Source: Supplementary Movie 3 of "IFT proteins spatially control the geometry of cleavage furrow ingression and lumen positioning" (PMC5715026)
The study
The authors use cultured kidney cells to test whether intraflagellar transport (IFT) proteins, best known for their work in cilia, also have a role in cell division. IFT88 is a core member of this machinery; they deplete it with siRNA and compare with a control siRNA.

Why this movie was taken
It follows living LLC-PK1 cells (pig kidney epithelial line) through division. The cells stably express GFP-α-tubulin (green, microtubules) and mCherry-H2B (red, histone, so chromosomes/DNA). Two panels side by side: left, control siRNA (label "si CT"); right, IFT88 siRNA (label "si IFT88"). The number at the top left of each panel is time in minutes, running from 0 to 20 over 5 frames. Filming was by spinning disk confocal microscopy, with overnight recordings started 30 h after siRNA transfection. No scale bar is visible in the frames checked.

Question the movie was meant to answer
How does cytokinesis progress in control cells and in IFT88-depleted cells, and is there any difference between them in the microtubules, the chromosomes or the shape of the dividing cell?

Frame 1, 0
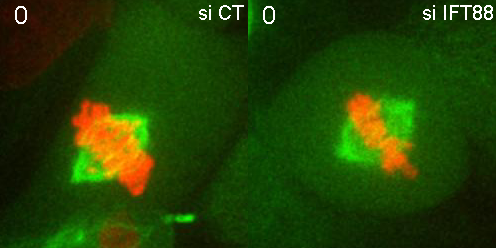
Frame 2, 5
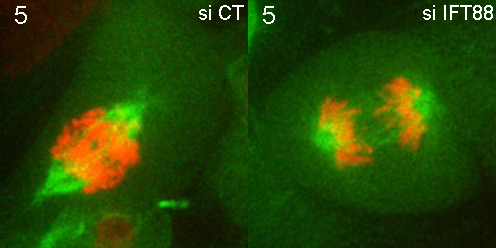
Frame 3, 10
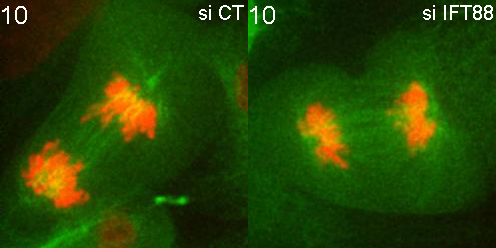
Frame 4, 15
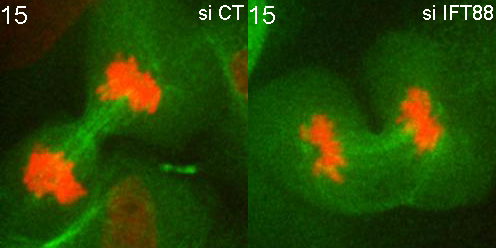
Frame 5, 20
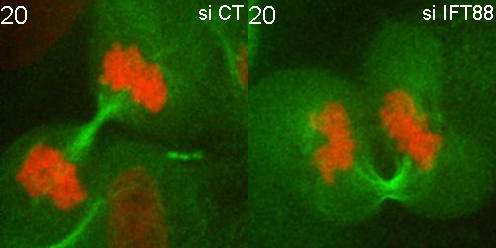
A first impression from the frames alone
Chromosome separation reverses as the daughters fold around an off-centre bridge. Seen: from clock 15 to 20 the two H2B sets come closer by roughly a fifth to a quarter and tilt toward each other, while the tubulin path joining them bends into a V at the far cortex and gets longer. Over the same interval the control sets stay apart or separate slightly further on a straight bundle. Known: anaphase B and daughter re-spreading normally keep sister sets apart, and a crosslinked central spindle can bear compressive load. Inference: the depleted midzone may be too pliant to act as a strut, so a one-sided ring swings the daughters shut like a hinge. That would give IFT88 an indirect mechanical role, keeping the midzone stiff and not only recruiting furrow regulators. Unequal adhesion could give the same shape.

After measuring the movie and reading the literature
One cell's separated chromosomes drift back together
In the one IFT88-depleted kidney cell filmed with marked chromosomes, which was cut from one side, the two separated chromosome groups moved about a quarter closer together while the microtubule bridge was drawn into a V; the cause is untested and the paper already draws this V-shaped end state.

What is missing comes first. The claim that IFT88 keeps the midzone stiff needs a stiffness or cutting test, control cells with equally one-sided furrows, rescue, and 3D tracking. None can be run on these movies.

The observation itself holds, in 1 of 1 depleted cells with marked chromosomes and 0 of 1 controls, over a single 5 min interval. The two sets separate to about 99 px by clock 15 and close to about 76 px by clock 20, a fall of 22-24% at every threshold; the control goes from 120 to 130 px. The facing edges close from 62 to 37 px, and the sets turn about 34 degrees relative to each other. The bundle, followed along its visible V, is about 132 px against about 105 px before, but only two of four tracing settings follow that V.

Focus or tilt is unlikely but not ruled out. It would need about 40 degrees of tilt (inference) and would not rotate the sets in opposite senses; H2B signal per set does not fall. Against this, both panels are blurrier at clock 20, and the paper does not say whether frames are projections.

That the daughters fold like a hinge is not shown. The one readable outer edge moves outward while its chromosomes move inward, without drift correction.

The pliant-midzone idea is not supported. Of 2 visible cells with one-sided furrow, bent bridge and marked chromosomes, 1 re-approaches; the other, treated with the MKLP2 inhibitor, goes on separating (by eye). That count also weakens my own preferred account, one-sided furrow geometry with relaxation of the daughters, so I hold it at about 55%, with adhesion or neighbours next. The depleted cell in Movie 1 keeps its poles apart; in Movie 2 daughter spacing is flat and chromosomes are unmarked. PRC1 stays at the midzone.

The source paper shows this very cell in Fig. 4a, scores asymmetric furrows in about 54% of depleted and about 28% of control cells, reports lateral bridges with mispositioned nuclei in 3D, and draws the V with closer nuclei in Fig. 6. Only the timed reversal is unreported in what was read, and no search returned it. It is a small detail, in one cell, of a phenotype already described, and its cause remains untested.

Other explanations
1) Uneven adhesion or neighbour contact as the main cause, about 25%. For: adhesion sets furrow asymmetry in HeLa and MDCK; would account for the 1 of 2 split. Against: nothing direct; adhesion is not imaged, so untested. 2) Midzone too pliant to act as a strut after IFT88 loss (first reader), about 5%. For: disorganised central spindle and reduced MKLP1/MgcRacGAP. Against: PRC1 still localises; the paprotrain cell bends without re-approach; Movie 1 depleted cell keeps its poles apart; the opened C. elegans paper describes the midzone as under tension. Its test (stiffness, midzone cutting, one-sided controls) cannot be run on these data. 3) Tilt or focus, about 10%. For: blurrier frame 20 in both panels; projection or single plane not stated. Against: needs about 40 deg tilt and 7 µm height difference (inference), and would not give opposite in-plane rotations. The 3D test cannot be run. 4) Segmentation or decondensation: rejected, about 2%; the same measure finds the control separating and four thresholds agree. Remaining few per cent: unlisted.

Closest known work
Nearest: PMC5715026 (opened, the source). Same cell in Fig. 4a, and the V-shaped bridge and closer nuclei are drawn in Fig. 6 and scored in 3D as nuclei mispositioning. Left as new: only the timed reversal of set separation between clock 15 and 20, in one cell. Nearest outside it: PMC4949487 (opened), adhesion sets furrow asymmetry and anaphase spindle tilt in HeLa and MDCK; differs in being top-bottom asymmetry, no re-approach in the passages read. PMC6983721 (opened): asymmetric furrow pushes the midzone aside in C. elegans AB; no re-approach in the passages read. PMC5177604 (opened): local ECT2 recruitment gives unilateral furrows in human cells; no set distance in the passages read. PMC6959978 (opened): daughters reorient in telophase in epidermis; different axis. PMC4557309 (opened): central spindle resilience under tension; rupture, not folding. PMC12013513 (abstract only): anillin and unilateral furrowing. From memory only, not checked: V-shaped spindles and apical midbodies in MDCK.

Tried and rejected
Threshold dependence (four levels, same result). Loss of one set from focus as sole cause (H2B sum stable), though blur rises in both panels. Low-power contour tracing failed by cutting across the gap in two of four settings. Movie 2 masks at clock 10 did not split properly and were not used; at 15-20 some neighbour leaks in. Rigid hinge closure of whole daughters not shown: the one readable outer edge does not follow its set inward, but drift was not corrected. Paprotrain distances are by-eye figure readings. Nine literature searches returned no report of sister sets re-approaching after one-sided furrowing.

